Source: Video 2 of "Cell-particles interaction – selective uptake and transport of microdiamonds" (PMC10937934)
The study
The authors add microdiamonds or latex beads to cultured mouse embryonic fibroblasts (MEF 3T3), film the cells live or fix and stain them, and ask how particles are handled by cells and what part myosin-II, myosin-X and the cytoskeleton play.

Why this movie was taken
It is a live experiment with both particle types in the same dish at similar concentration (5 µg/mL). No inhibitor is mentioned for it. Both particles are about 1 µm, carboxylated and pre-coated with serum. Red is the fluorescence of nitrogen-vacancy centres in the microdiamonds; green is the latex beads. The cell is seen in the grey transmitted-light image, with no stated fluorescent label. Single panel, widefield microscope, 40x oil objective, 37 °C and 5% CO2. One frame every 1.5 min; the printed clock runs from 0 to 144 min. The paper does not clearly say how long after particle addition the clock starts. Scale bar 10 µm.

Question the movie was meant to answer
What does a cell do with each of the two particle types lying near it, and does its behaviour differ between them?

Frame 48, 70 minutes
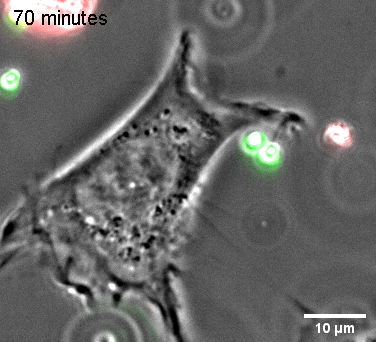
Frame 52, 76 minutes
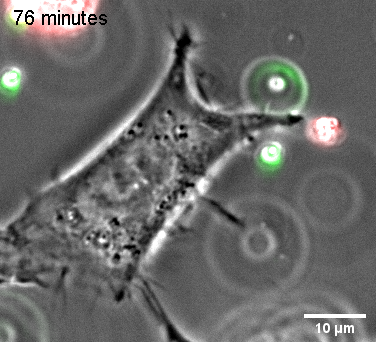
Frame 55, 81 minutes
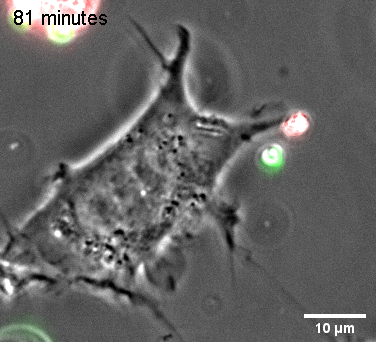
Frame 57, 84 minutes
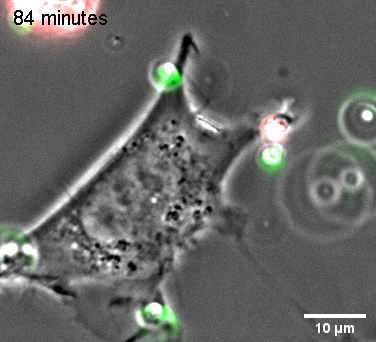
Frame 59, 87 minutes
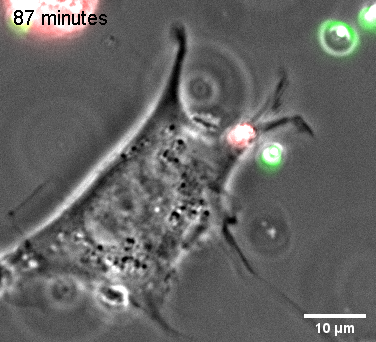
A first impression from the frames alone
Nucleus slides rearward past a nearly stationary organelle cluster while the microdiamond is hauled in. Seen: at about 60-70 min the bright spot overlies the nucleus and the granule rosette lies at its neighbour-facing edge. By about 94-103 min the nucleus has moved several µm toward the far end. The rosette has barely moved and the spot has moved clearly less, so both now lie between the nucleus and the microdiamond-facing flank. Most of the shift overlaps the hauling at 76-94 min. Known: in polarising 3T3 fibroblasts, rearward nuclear movement past a stationary centrosome sets cell polarity. Inference: the cell may be repolarising toward the side that gripped the particle, either because of particle traction or because the neighbour was lost at 60 min. The notes follow the particle but not this internal reorientation.

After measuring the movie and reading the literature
Nucleus swings around a nearly fixed organelle cluster
In one mouse fibroblast that hauls in a diamond particle, the nucleus swings in an arc around a nearly fixed cluster of granules while turning in the same sense, but this began before the particle moved and resumed after it was taken in, so the particle is probably not its cause.

In this movie one mouse fibroblast loses its neighbour at about 60 min, then grips a microdiamond and draws it in from about 75 to 94 min. The first reader saw the nucleus slide rearward past a nearly stationary organelle cluster and suggested repolarisation toward the gripped particle. The decisive tests, a labelled centrosome and matched cells without a particle or without neighbour loss, cannot be run on these files. Everything below about cause is therefore inference from one cell.

The motion itself is real. Against a steady background the nucleus moved 6.2 µm between frames 48 and 64 and the flank granule rosette 2.0 µm. Their slip of 4.4 µm exceeds the 1.9 µm maximum of equal windows starting in the first 32 frames.

The description needs correcting. Other granule clusters moved 4-5 µm, and the bright spot crossed the nucleus. The nucleus did not withdraw from the rosette: separation stayed near 7.5 µm while the line joining them swung from 38° to -2° between frames 48 and 70. Nuclear texture turned in the same sense, by 36° between frames 50 and 70, with a method that recovered known rotations.

Timing argues against the particle as the trigger. The nucleus had already turned 16-20° in frames 46-51, before the diamond moved, and 16° in frames 5-13, before the neighbour was lost. It turned another 54° in frames 84-97, after the haul. The first reader listed an early start as a refutation. Against my reading, slip was fastest, 0.185 µm/min, during the haul itself, compared with 0.11 before and 0.13 later, so a mechanical contribution remains possible.

The pattern did not repeat in the one other cell that could be tracked. In Video 10, rosette and nucleus both travelled about 15 µm and drew closer together. Their axis turned 18° in the same sense, mostly after the diamond reached the cell, while the angle between rosette and diamond widened. That speaks against alignment toward a particle, but it also shows that the fixed hub is not general.

I favour spontaneous or shape-driven nuclear turning about a hub that happens to stay put in this cell. That the hub is the centrosome region is untested.

The source paper does not report it: text, Fig. 2 and Supplementary Figs 3 and 4 treat only uptake and particle accumulation. The nearest paper opened shows the nucleus of polarising 3T3 cells moving off-centre while the centrosome reorients. What is left as new is a single unlabelled example in another setting.

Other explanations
1. Particle grip or traction triggers the repositioning (about 12%). For: fastest slip coincides with hauling; Video 10's axis turns 18° in the same sense around its uptake. Against: rotation of 16-20° at f44-51 before the diamond moves, a bout of 54° long after, and no closing of the rosette-diamond angle in Video 10. In the main movie that angle falls 49° (f48), 45° (f63), 36° (f70), 31° (f97), only partly during the haul. The arm probed near the diamond before f51, so an unseen earlier contact is not excluded.

2. Classical rearward nuclear movement past a stationary centrosome after neighbour loss (about 20%). For: slip is higher after about 60 min; rosette nearly fixed; final axis points toward the particle-side arm. Against: drift and a turn before 60 min, constant separation, nuclear rotation, no centrosome label.

3. Whole-cell translation or rotation only (about 8%). For: upper and bottom granules move 4-5 µm and the margin moves in. Against: 4.4 µm slip; rosette axis turns about 40° (f48-70), upper granule axis about 10°.

4. Drift, focus or tracking artefact (about 5%). Against: static ring, checked overlays, synthetic rotations recovered. For: granules are unlabelled, and their identity over long spans is uncertain.

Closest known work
Nearest opened: PMC8043254 (passages). In wounded, LPA-stimulated 3T3 fibroblasts, dorsal actin flow moves the nucleus off-centre, away from the leading edge, and the centrosome reorients. Same: fibroblast nucleus moves relative to an organelle hub. Differs: labelled, wound edge, many cells; here an arc of near-constant radius with nuclear rotation beside particle uptake, in one unlabelled cell.

PMC6373915 (opened, passages): live nucleus-Golgi tracking in C3H10T1/2 mouse fibroblasts on wrinkled substrates. Same: nucleus-organelle axis as a polarity readout. Differs: labelled, substrate cue, population data.

PMC5299216 (listing only): bead carried by actin on the lamellipodium of Swiss 3T3 cells; no nuclear readout in the abstract opening.

From memory only, not returned by searches: rearward nuclear movement with a stationary centrosome (Gomes 2005); dynein-driven nuclear rotation in motile fibroblasts (Levy and Holzbaur 2008). A further rotation search was refused.

Left as new: only the description of such turning in this particle-uptake setting, n = 1.

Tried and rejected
Latex-bead threshold centroid as drift marker: unstable, colour halo shifts. Small dark dot: poor matches. Direct rotation match f34-49 failed; shorter spans f43-51 succeeded, f34-46 stayed weak. Right-hand edge profile unreliable, and upper-left edge saturates at the search limit from f60. Bottom granule tracker weak (NCC down to 0.42). Early identity of the upper granules doubtful. My first draft said, by eye, that the Video 10 rosette stays at the same nuclear pole; tracking showed an 18° turn and a shrinking separation, so that statement is withdrawn.

